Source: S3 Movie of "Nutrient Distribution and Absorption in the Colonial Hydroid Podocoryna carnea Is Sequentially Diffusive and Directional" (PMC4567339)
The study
The authors feed a single polyp of a hydroid colony an artificial food pellet (egg white and brine shrimp homogenate) containing albumin labelled with the red dye Texas Red, then image where the label goes in the colony. Most work is on Podocoryna carnea. Polyps and stolons share one system of fluid-filled gastrovascular canals lined with digestive cells.

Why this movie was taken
It adds observations in a related hydroid, Hydractinia symbiolongicarpus. Its colony has feeding polyps, a stolonal mat and stolons emerging from the mat edge. The mat lacks the chitinous covering (perisarc), so signal is stronger, and its canals are smaller, so many fit in one field. Single greyscale panel; brightness is taken to be tracer fluorescence. One frame per hour, 1 to 94 h; the printed clock is hours post-feeding (hpf). Scale bar 2 mm in the caption (1 mm in a figure using frames from this movie).

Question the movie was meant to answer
Where is the food label in the colony over the days after feeding, in what form does it appear, and does this change with time?

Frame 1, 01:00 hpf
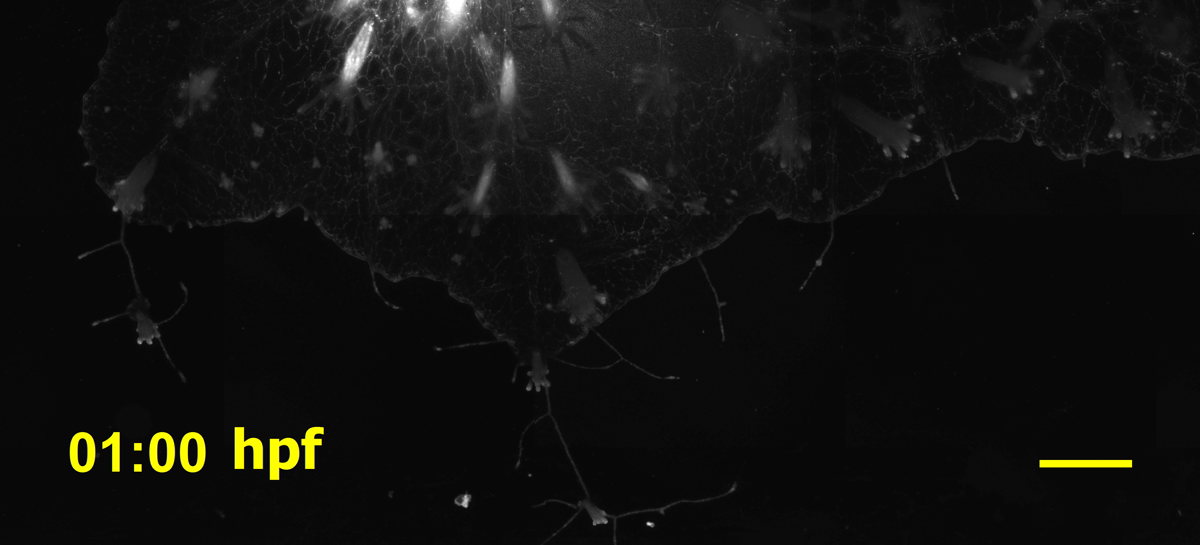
This Hydractinia colony is one animal body with many mouths: feeding polyps rise from a stolonal mat, and stolons, some carrying small polyps of their own, extend beyond its edge. All share a gastrovascular cavity; in the mat, a network of gastrodermal canals connects the polyps (PMC7098123). In colonial hydroids generally, a fed polyp breaks food down in its gut and begins a series of muscular contractions that drive fluid and fragments into the canals (PMC4659590), where digestive cells can engulf particles and finish digestion inside the cell. The labelled albumin tests where food goes, and whether it stays in the fluid or ends up packaged in cells.

At 1 h the meal is already being shared, but unevenly. The brightest polyps cluster in the mat interior, probably at or beside the fed polyp, which may lie partly out of view. Several neighbours have a bright core along the body column while their tentacles stay dim, as expected if labelled fluid has entered their gut cavities. Polyps farther away are much fainter, and their glow may be partly tissue autofluorescence. The mat's canals show as a faint mesh with scattered fine specks, and the stolons are only dimly outlined. One frame cannot tell whether those specks are drifting food fragments or label already taken up by lining cells.

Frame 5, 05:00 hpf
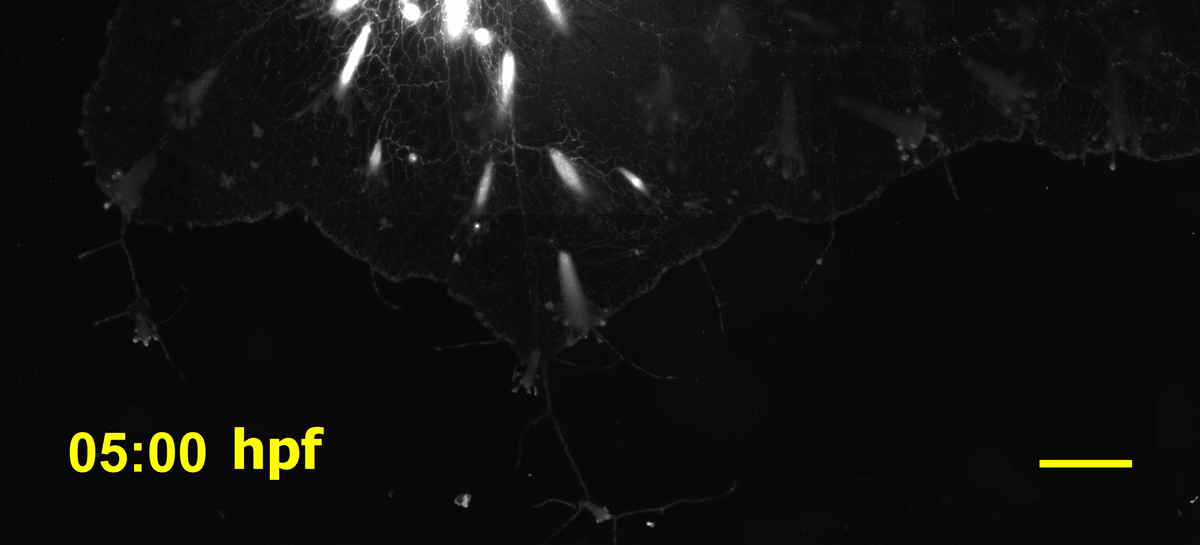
The colony is passing the meal outward through its canals, and nearby polyps are filling. The large polyp near the mat margin fills from the base up: it is dim at 1 h, has a brighter base at 2 h, and by 4-5 h label occupies most of its lower column while the mouth end and tentacles stay dim. The receiving polyps closer to the source behave differently, gaining label along the whole column with the middle brightest, so base-first filling is not yet a general rule. Canals linking the brighter polyps to one another sharpen over the same hours, so these are the likely supply routes. Small polyps and a rounded body, possibly a bud, brighten too.

Gut fluid in hydroids generally moves within minutes, so a rise lasting hours probably means that lining cells are accumulating label, with continued delivery from the fed region contributing. Close-up filming of the related Podocoryna supports this: patches along the canal walls become labelled within tens of minutes and keep their places while smooth pulses of label pass through the lumen. In this movie fluid and cell-held label cannot yet be separated.

Sharing remains local. Distant polyps and the peripheral stolons have not brightened, which supports reading much of their faint glow as autofluorescence.

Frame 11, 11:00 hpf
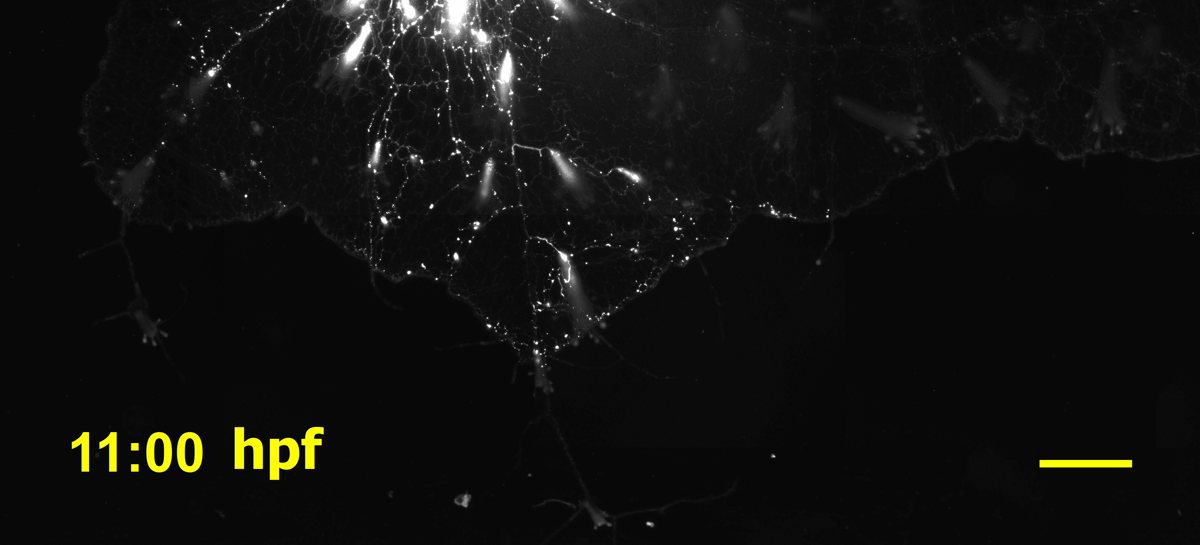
The colony has entered a second phase of distribution, in which label travels or collects as discrete particles rather than as a diffuse glow. Little new label spreads until about 7 h. Beads of label then appear around 8-9 h along canals near a small polyp in the central mat, multiply by 10 h, and by 11 h stud the network down to the mat margin and around a formerly dim polyp farther out.

Several polyp columns fade over the same hours, so polyps may be releasing previously absorbed label, perhaps as vesicles or shed digestive cells. Late fragments from the fed region could also contribute. The large marginal polyp now has a bright strand running from its supply canal into its base, and a neighbour's supply canal carries a similar streak, suggesting concentrated material in the lumen.

The change in form is not peculiar to this colony: close-up filming of Podocoryna at 10 h also shows particles in the canals. There some shift or vanish within seconds while others stay put for minutes, and smooth streaks flash through the lumen between them. Both carried and lodged or engulfed particles are therefore likely here. Some beads stay at the same sites for hours, consistent with uptake by lining cells or lodging in narrow canals; hourly frames cannot separate these. Peripheral stolons and the polyps on the far side of the mat remain essentially unlabelled.

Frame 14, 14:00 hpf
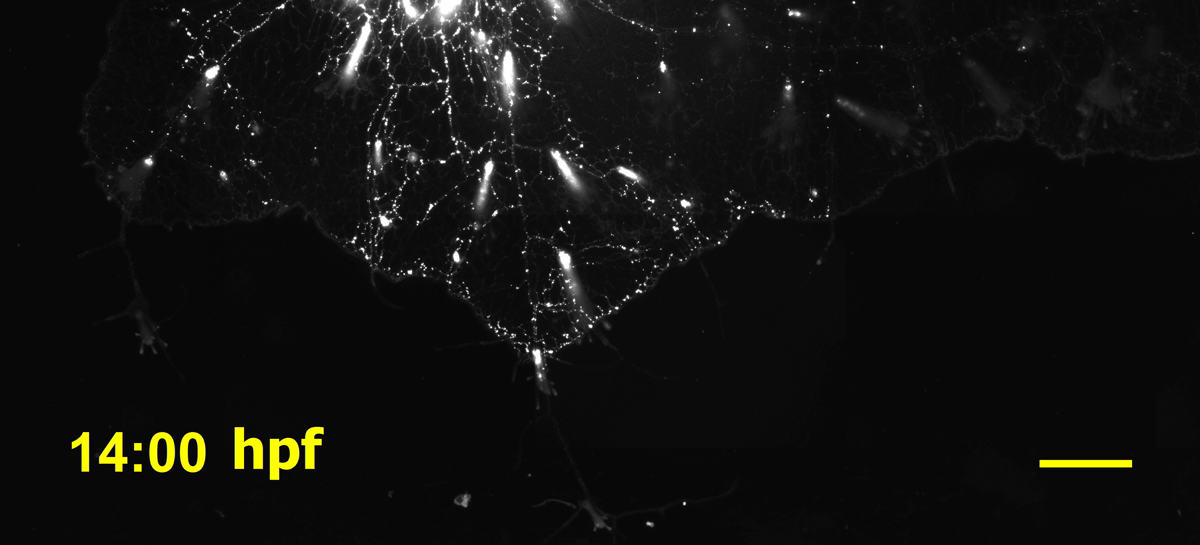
The colony is depositing label as lasting deposits well beyond the fed region. Beads multiply along the canals through 12-13 h, and many then hold their positions to 14 h, outlining the mesh and mat margin. By contrast, the smooth bright strand entering the large marginal polyp and the streak in a neighbour's supply canal are both gone by 12 h, and a new winding strand beside a polyp in the lobe opposite the far mat is present only at 12 h. These were therefore probably passing luminal pulses, like the streaks that cross Podocoryna canals within seconds in close-up filming, while the lasting beads fit uptake by canal-lining digestive cells, although lodged fragments remain possible.

Base-first uptake now becomes common. The marginal polyp gains a bright base, and the small polyp where a stolon leaves the mat is lit at its base from about 12 h. Previously dim polyps on both sides acquire basal spots from 11-13 h, so delivery now reaches distant parts of the mat. This renewed brightening means the earlier fading need not indicate lasting release from polyps. The outermost stolons and their polyps still show little label.

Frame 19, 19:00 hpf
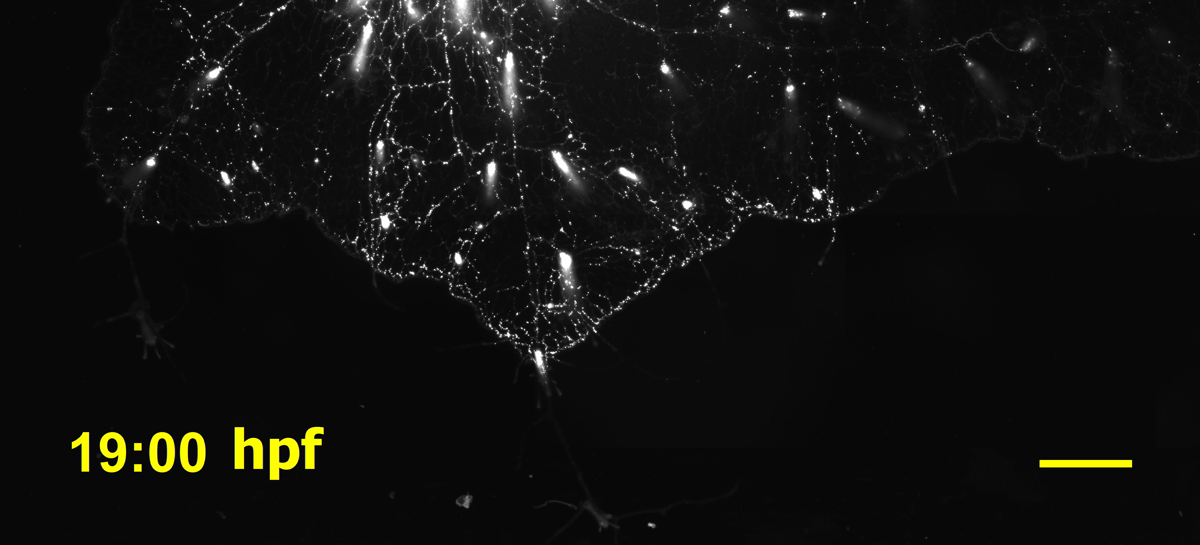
The colony is now extending its network of deposits into the far mat, while the central network mostly holds what it has. In the centre, many beads keep their places along the same canals from 14 to 19 h as the polyps beside them move, which strengthens the case for uptake by lining cells over drifting food, though lodged fragments are not excluded. New, finer beads fill in along the mat margin.

Toward the distant side, beads appear along previously dim canals and a short stolon at the margin from about 16-17 h, and polyp bases there brighten. At 19 h a smooth, wavy strand reaches one far polyp; absent an hour earlier, it is probably a luminal pulse still delivering label.

The brightest interior polyps have dimmed somewhat by 18-19 h, consistent with the source region exporting or degrading its label. Several other polyps keep label concentrated at the base, perhaps a favoured uptake site. The long outer stolons and their polyps remain nearly unlabelled.

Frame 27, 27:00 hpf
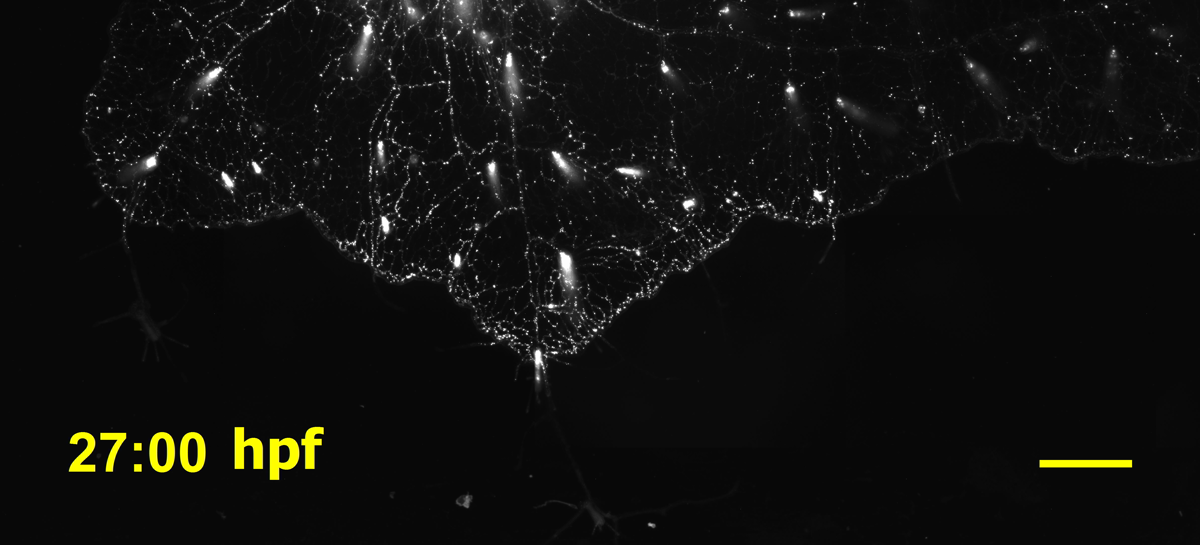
The colony has shifted from large-scale delivery to fine redistribution: label leaves the source region and spreads as smaller deposits through the mat. The wavy strand at the far polyp is gone by 20 h, supporting its reading as a passing luminal pulse, and another smooth strand lights a marginal canal loop of the far mat at 22 h and is gone at 23 h. Beads then accumulate around that loop, so such pulses probably still supply the far mat. Meanwhile fine specks gradually fill the mesh between the main canals, most clearly in the lobe opposite the far mat and in the far mat itself, while the central margin keeps a dense band.

The brightest interior polyps lose about a third of their glow between 19 and 27 h. Inert debris beside the colony fades only about a tenth over the same hours, so bleaching alone is unlikely to explain this loss. Many central beads still trace the same canals but look finer and dimmer by 27 h: lining cells may be digesting their label or passing some of it on for uptake elsewhere.

Label also crosses the mat edge. From about 22 h beads line the first stretch of the outer stolon beside the opposite lobe, although its polyp stays unlabelled. The short marginal stolon by contrast loses much of its beaded label, so not every deposit is permanent. Polyp bases remain bright, consistent with sustained retention there.

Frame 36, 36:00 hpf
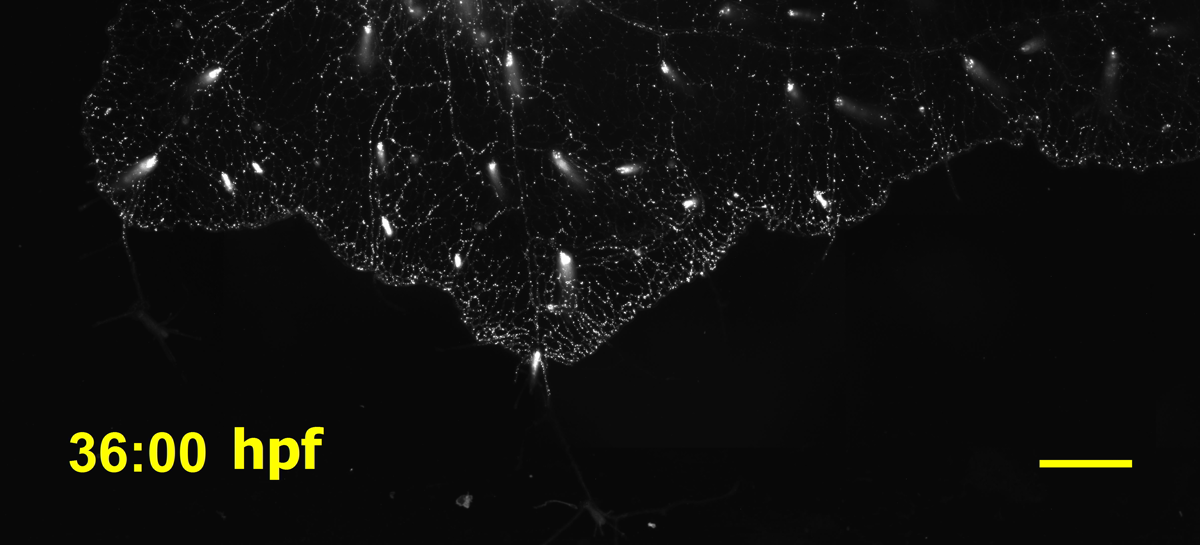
The colony is concentrating its redistributed label in the mat margin. Fine specks multiply there until, by 36 h, a broad band of dense, closely spaced rows follows the small canals toward the edge of the central lobe. The beads along the main interior canals become finer and dimmer over the same hours, and the interior source polyps fade further. The change is gradual, which suits small amounts of label being released, carried and taken up again by digestive cells better than one large pulse, though degradation or bleaching could explain part of the interior loss. Bleaching cannot explain the marginal gain.

The mat edge also advances, most clearly along one flank of the central lobe, by roughly 0.15-0.3 mm between 27 and 36 h depending on the scale used. Hydractinia colonies are known to grow by expanding the mat edge or lengthening stolons (PMC7098123). Nutrients may therefore be reaching tissue that is growing; the label itself cannot show that they are used for growth.

Most polyps stay brightest at the base, and one far polyp's base brightens, so delivery there continues. Two interior polyps look grainier by 35-36 h, hinting at label packaged in cells. Beads now line the first stretch of both long outer stolons, but the rest of these stolons and the polyps they carry remain faint, so label stops short of them.

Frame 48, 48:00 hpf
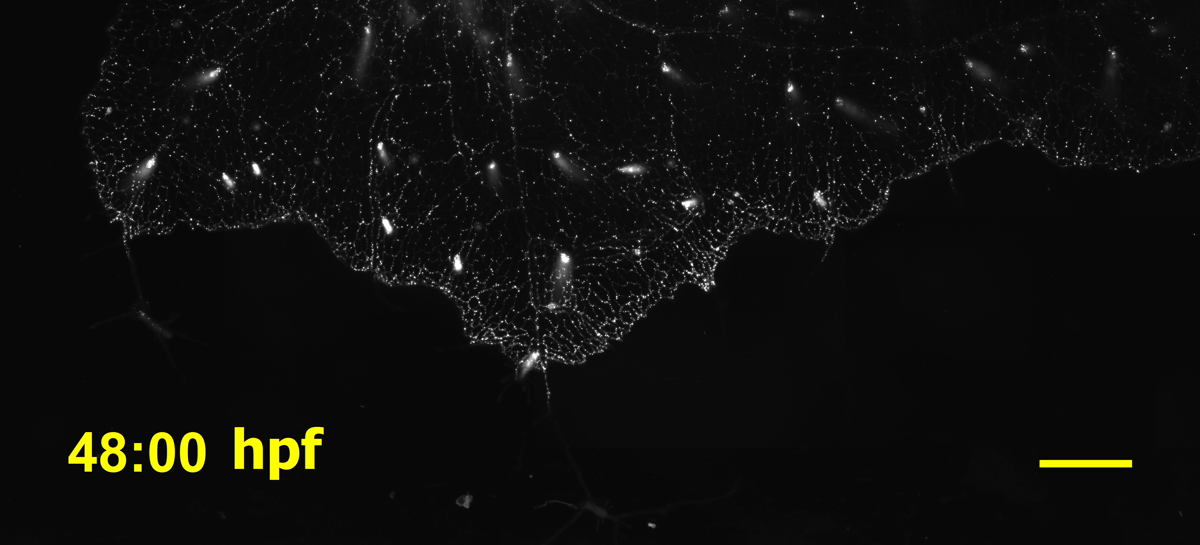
The colony is now spreading label more evenly along the marginal canals. The separate coarse beads of 36 h gradually become finer, closely spaced deposits, and by 48 h these trace a branching mesh of small canals out to the edge. Because the deposits follow canal paths and the mesh persists for hours, uptake by many neighbouring lining cells fits better than drifting fragments, although hourly frames cannot show the transfer itself.

Interior beads and many polyps keep dimming; several columns fade until little more than a basal spot remains. Export, digestion of the labelled protein and bleaching could all contribute.

The mat is growing: a small lobe emerges from one flank of the central margin from about 40-42 h and persists, with label at its edge. This strengthens the earlier hint that label reaches advancing tissue, though not that its nutrients build it.

Label also jumps ahead along the outer stolon beside the opposite lobe. Its front of beads had stood near the first branch since about 27 h; at 47-48 h fine specks appear at the base and along the column of the polyp farther out, while the stretch of stolon between stays nearly bare. A jump across unlabelled tissue points to particles carried in the canal fluid and caught in the polyp, rather than label creeping from cell to cell.

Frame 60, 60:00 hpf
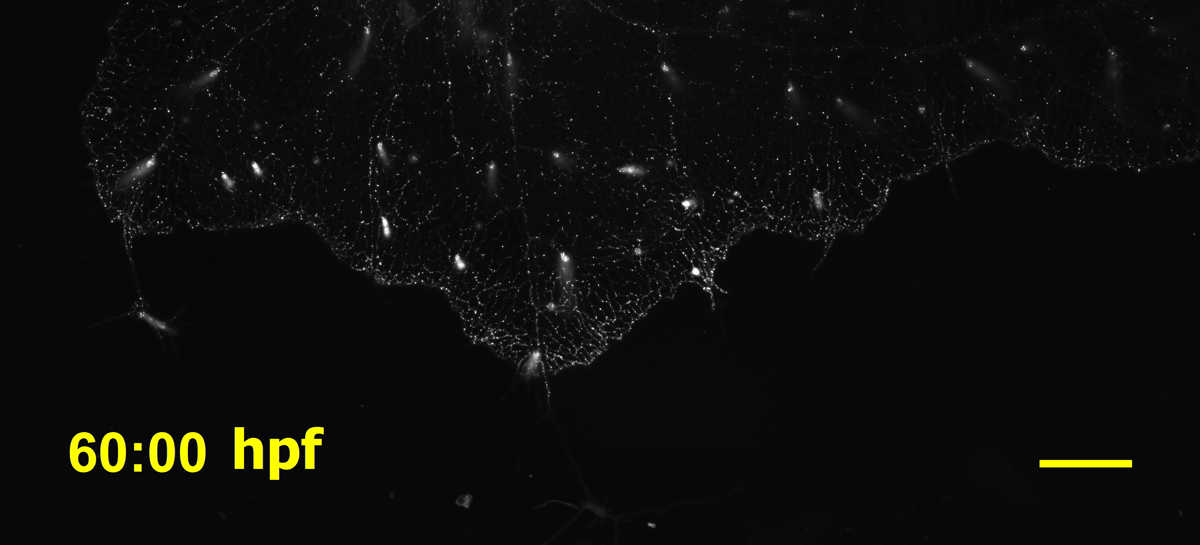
The colony is still moving label more than two days after the meal, now out along a stolon. The polyp on the outer stolon beside the lobe opposite the far mat brightens mainly between 48 and 52 h, first at its base and then along its column, and it keeps this gain to 60 h. Specks also collect at its base and along the supplying stolon. This polyp gains label while most of the mat dims, so some label must still be mobile; it was probably released by mat cells and carried in canal fluid. The other long outer stolon is beaded only along its first stretch, up to its first branch, and its distal polyp shows no comparable gain.

The marginal mesh keeps its layout but fades gradually, as do many polyps and interior beads, consistent with digestion, export or bleaching.

The new lobe on the central flank now puts out two thin projections, probably young stolons, and from about 50-52 h has a persistent bright spot at its base, perhaps a polyp bud. In a neighbouring marginal stolon, labelled tissue creeps outward again along the faint track of the stolon's earlier, longer course. Label therefore reaches growing tissue, although its use there remains unproven.

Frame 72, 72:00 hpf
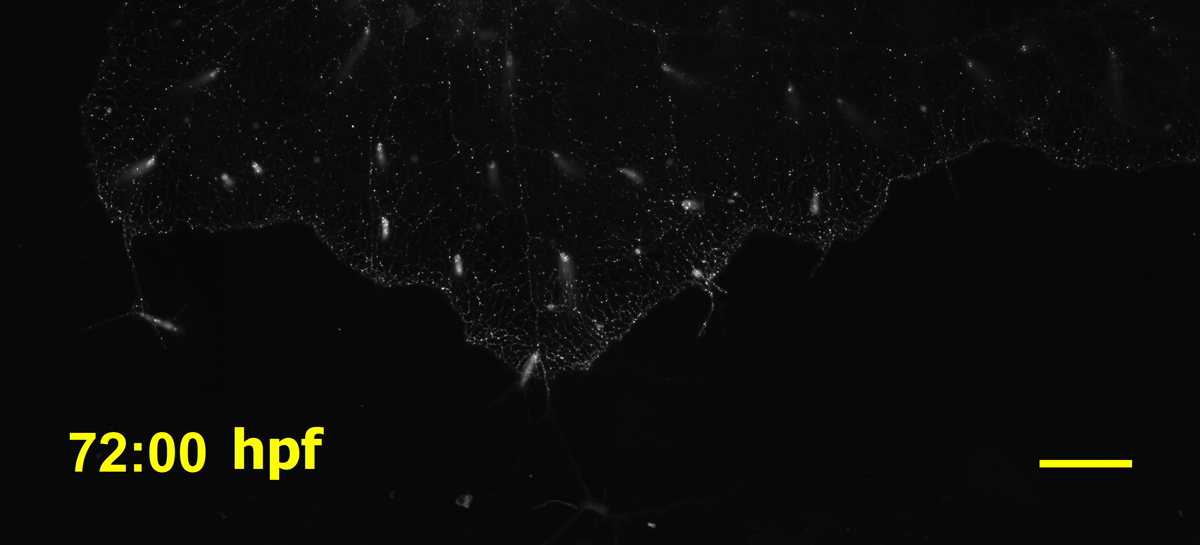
The colony is mainly losing or diluting its stored label now, with little new large-scale delivery. Interior beads, most polyp bases and the marginal mesh fade gradually, but the surviving specks still follow the same canals, as expected if lining cells are digesting or slowly exporting their contents. The central margin dims by about a fifth over these 12 h while inert debris beside the colony dims by only 4-7%, so most of this loss is probably real rather than bleaching. The polyp on the outer stolon beside the lobe opposite the far mat holds its label much better, peaking near 62-66 h, with bright patches in its column and specks at its base. Turnover or continued supply must therefore differ between parts of the colony.

Growth continues. One thin projection from the new flank lobe lengthens by roughly 30-60 µm per hour, depending on the scale used, supporting its identity as a young stolon; stolon tips of the related Podocoryna advance at about 7-51 µm per hour (PMC4659590). It carries label as specks along its length. The bright spot at its base, possibly a polyp bud, dims meanwhile, so its label may be spreading into new tissue, being digested or bleaching.

A second possible polyp bud condenses inside the central lobe's marginal mesh from about 68 h. It brightens while the mesh around it fades, so either label or labelled cells are gathering there.

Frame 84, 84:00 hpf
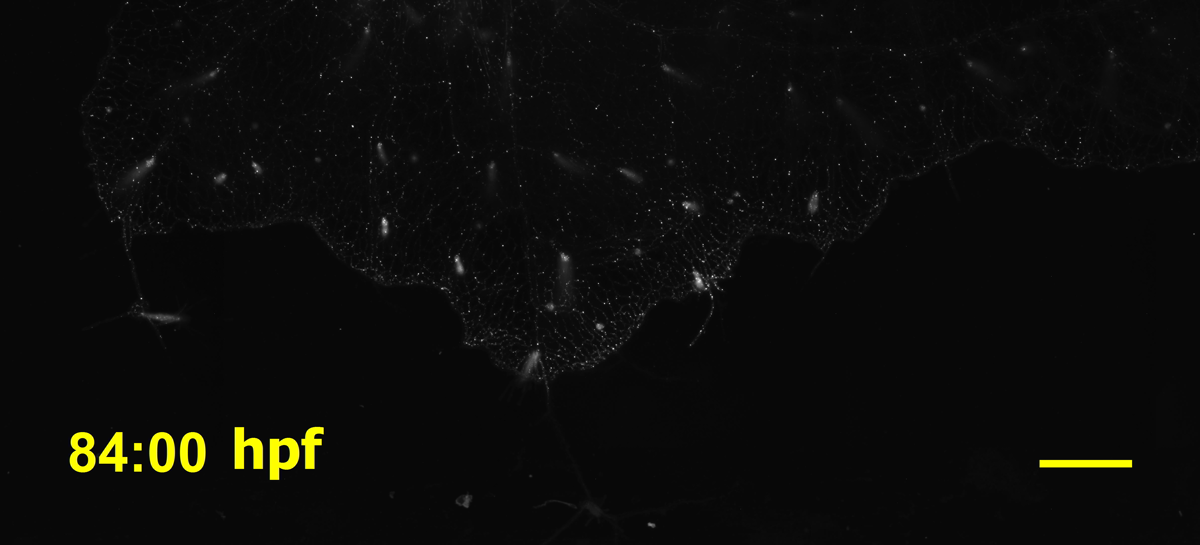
The colony is losing label almost everywhere, while its growing points keep or concentrate what is left. Interior canals, polyp bases and the marginal mesh dim, yet the remaining specks keep to the same canal paths, as expected if lining cells hold the label while digesting or slowly exporting it. Debris beside the colony fades by only 5-6% while the central margin loses about a quarter, so bleaching is at most a small part of this. The central lobe keeps the clearest mesh, while the far mat is now faint. The polyp on the outer stolon also fades modestly and loses much of its patchiness, so its earlier advantage was slower loss or late supply rather than permanent storage.

The flank lobe is building. From about 74 h the bright body at its base stretches from a round spot into a short column directed over the mat edge, which supports its identity as a young polyp, and it holds its label almost unchanged after its earlier dimming. The mat margin beside it advances between about 72 and 81 h, filling in around the lobe. The young stolon lengthens a little more until about 80 h and carries specks along its length. The other possible bud, inside the central lobe's mesh, brightens to a peak near 77 h against fading surroundings and stays compact. Growing tissue is therefore probably retaining or still gathering label, although the movie cannot show that it builds with it.

